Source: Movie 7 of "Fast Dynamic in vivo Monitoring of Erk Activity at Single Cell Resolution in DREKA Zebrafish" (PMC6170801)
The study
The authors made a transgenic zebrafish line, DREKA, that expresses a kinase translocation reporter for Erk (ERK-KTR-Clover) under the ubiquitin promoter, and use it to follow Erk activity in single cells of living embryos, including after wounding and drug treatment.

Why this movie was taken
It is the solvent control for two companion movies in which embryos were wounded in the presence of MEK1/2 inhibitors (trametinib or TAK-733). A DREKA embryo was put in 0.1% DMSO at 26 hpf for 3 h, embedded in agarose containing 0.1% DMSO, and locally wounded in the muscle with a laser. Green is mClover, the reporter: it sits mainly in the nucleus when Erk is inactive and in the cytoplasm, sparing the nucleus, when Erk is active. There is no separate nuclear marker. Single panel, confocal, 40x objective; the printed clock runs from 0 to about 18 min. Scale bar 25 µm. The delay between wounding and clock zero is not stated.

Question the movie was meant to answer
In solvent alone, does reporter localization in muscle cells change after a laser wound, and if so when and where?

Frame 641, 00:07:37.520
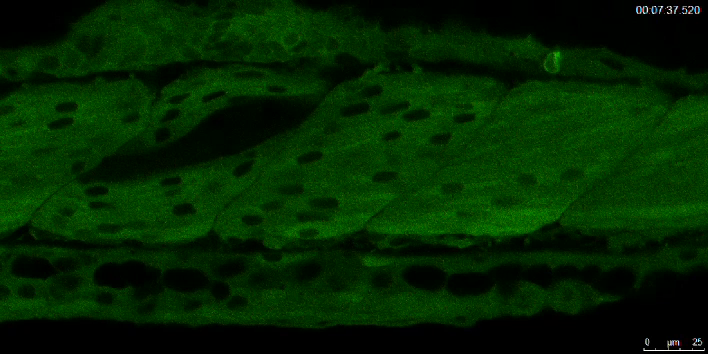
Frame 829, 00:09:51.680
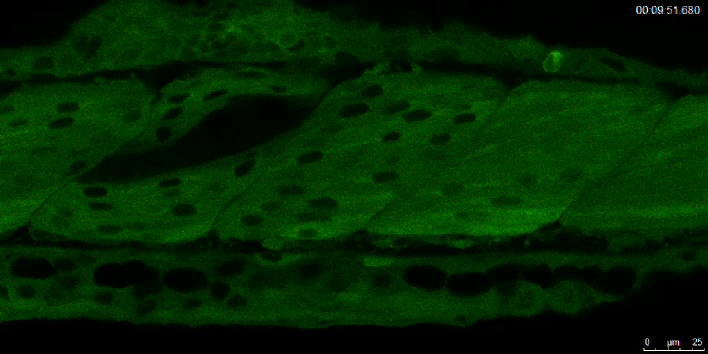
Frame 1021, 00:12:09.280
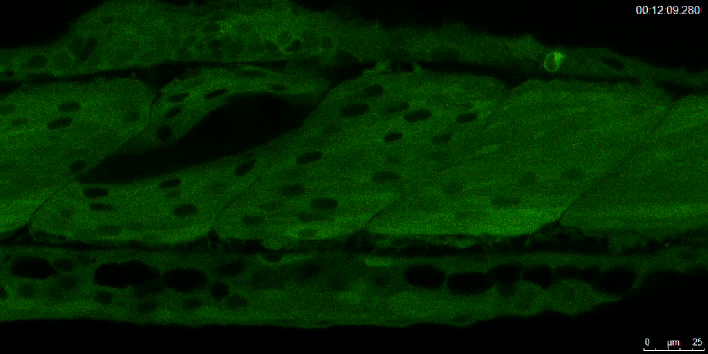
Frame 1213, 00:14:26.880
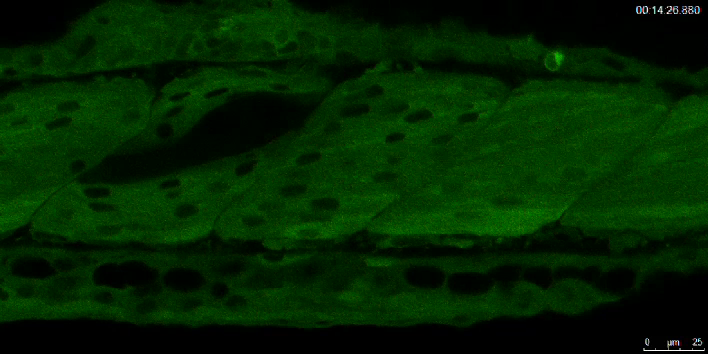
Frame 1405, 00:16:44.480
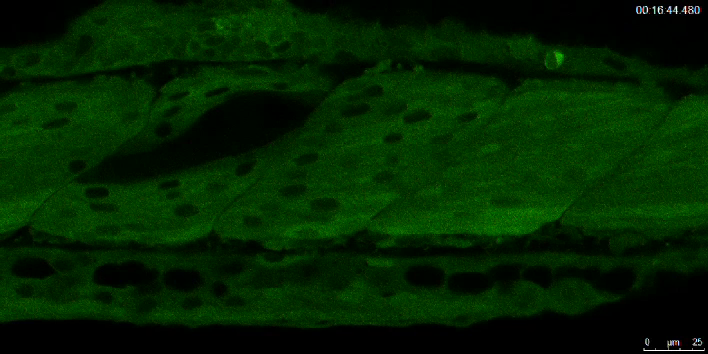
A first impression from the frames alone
Erk signalling persists beside the wound but partly reverses farther out, although onset was nearly synchronous. Nuclei touching the strip stay strongly reporter-poor from about 3 min to the end. Nuclei in the neighbouring myotomes regain reporter from about 7:30, and those in the segment beyond fade almost to cytoplasmic level. Distance hardly sorted onset within the first three myotomes, yet it sorts duration. Re-import implies lower Erk activity. Inference: either a wound signal lasts at its source and decays outward, or fast feedback ends only the weaker inputs. Duration may tell cells how close damage is better than onset does.

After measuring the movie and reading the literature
Wound-edge muscle cells keep Erk on longest
In one wounded zebrafish embryo, none of 9 muscle nuclei beside the damage but 21 of 37 farther ones partly regained the Erk reporter within 18 minutes, an order (far cells off before near cells) that the source paper already describes over about an hour.

When fish muscle is wounded by a laser, nearby fibres switch on Erk and the reporter leaves their nuclei. The question is whether cells touching the damage hold that state while farther cells let it go.

In Movie 7 the border cells do hold it. None of 9 nuclei within 8 um of the emptied strip regained more than 30% of the lost nuclear signal by 18 min, against 21 of 37 farther responders. All four responders in the segment beyond regained more than 30%. But 16 of 37 farther nuclei did not recover that much, and some up to about 60 um away stayed dark. Once the border cells are set aside, distance no longer predicts recovery within the three myotomes (rho 0.19, p=0.28). So this is border against the rest, not a graded code.

Onset did not depend on distance within those three myotomes, but the segment beyond came on later, at about 200 s. 'Nearly synchronous' holds only for the first three.

Part of the effect is optical. This is a single plane, and the three strongest 'recoveries' lost their outline. In inhibitor-treated wounds, where Erk cannot switch, a fifth to a quarter of nuclei also lost contrast, but gains roughly matched losses and loss did not depend on distance. In Movie 7 fading outnumbered appearance 23 to 3, and the trend survives, weaker, in 34 focus-stable nuclei, of which only 4 border the wound.

Border nuclei are also the most depleted, and an almost empty nucleus may hide a modest fall in Erk. Matching for depth gave mixed results: a trend among deep nuclei, but none in one subset. What is seen is slower reporter return at the border. That the signal lasts longer there is inference; source persistence and feedback were not tested.

Of two other uninhibited wounds, Movie 4 agrees: 6 of 7 border nuclei outlasted all 16 others, though switch-off time alone does not correlate significantly with distance. Movie 3 shows no significant trend. Both show onset sorted by distance.

The source paper already says distant muscle cells become inactive first, after about 45 min, and adjacent cells follow around one hour, in six embryos; Figure 2F shows example cells. Okuda and colleagues reported that the muscle and skin burst is lost even at the wound.

The finding is real in outline and already described. What remains new is an earlier, single-embryo count.

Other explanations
1. Focal drift. For: lost outlines and late-appearing nuclei; in inhibitor movies 35/148 and 47/245 nuclei lost >30% contrast v 26/68 in Movie 7. Against: fade v appear is 23 v 3 in Movie 7 but 26 v 26 and 20 v 34 in the controls; no distance trend in the controls; trend survives in focus-stable nuclei. As sole cause about 0.1; as contributor about 0.9.

2. Depth or nonlinear readout: a nearly empty nucleus shows less change for the same fall in Erk. For: recovery v minimum N/C rho 0.47, distance v minimum 0.55; partial correlation -0.08 in one subset; black level reads 0 outside the fish. Against: border nuclei are at 10-25 grey levels with no zero pixels; depth-matched test rho 0.46. As main cause about 0.35.

3. Leaky or dying border cells losing reporter without Erk. For: the strip widens, 5733 to 10322 px. Against: in the inhibited wounds no tracked nucleus fell below N/C 0.9; in Movie 4 most border nuclei later recovered. About 0.1.

4. Continuing wound extension restimulating the border: fits the widening strip and the paper's second rupture; not separable here, and a form of the best explanation.

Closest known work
Nearest: PMC6170801 (source, opened): same switch-off order, distant before adjacent, at 45-60 min; differs in earlier timing here and in onset ordering.

PMC8175085 (Okuda 2021, opened by passages): Erk rises in ablated and adjacent vessels, then lasts only in the ablated vessel; in muscle and skin the burst was transient and lost even at the wound. Similar idea, different tissue and time scale.

PMC4337632 (Hiratsuka 2015, opened by passages): ERK waves from mouse skin wounds with single-cell distance analysis; propagation rather than duration.

PMC3820245 (Li 2013, abstract opening only): early ERK phase after Xenopus wounding; no distance sorting seen there.

Left as new: only the early (8-18 min), per-nucleus count in this embryo, and onset not sorted by distance within three myotomes.

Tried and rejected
A permissive detection of 79 objects included septum, edge and static objects, removed before analysis. The first focus-stable correlation mispaired recovery and distance; discarded and redone. Sole-cause focal drift was tested against inhibitor movies, including by distance, and rejected. A graded distance code was tested beyond 8 um and not supported. Movie 3 was tested and showed no significant trend; its border nuclei lie in dim tissue, so that test is weak.

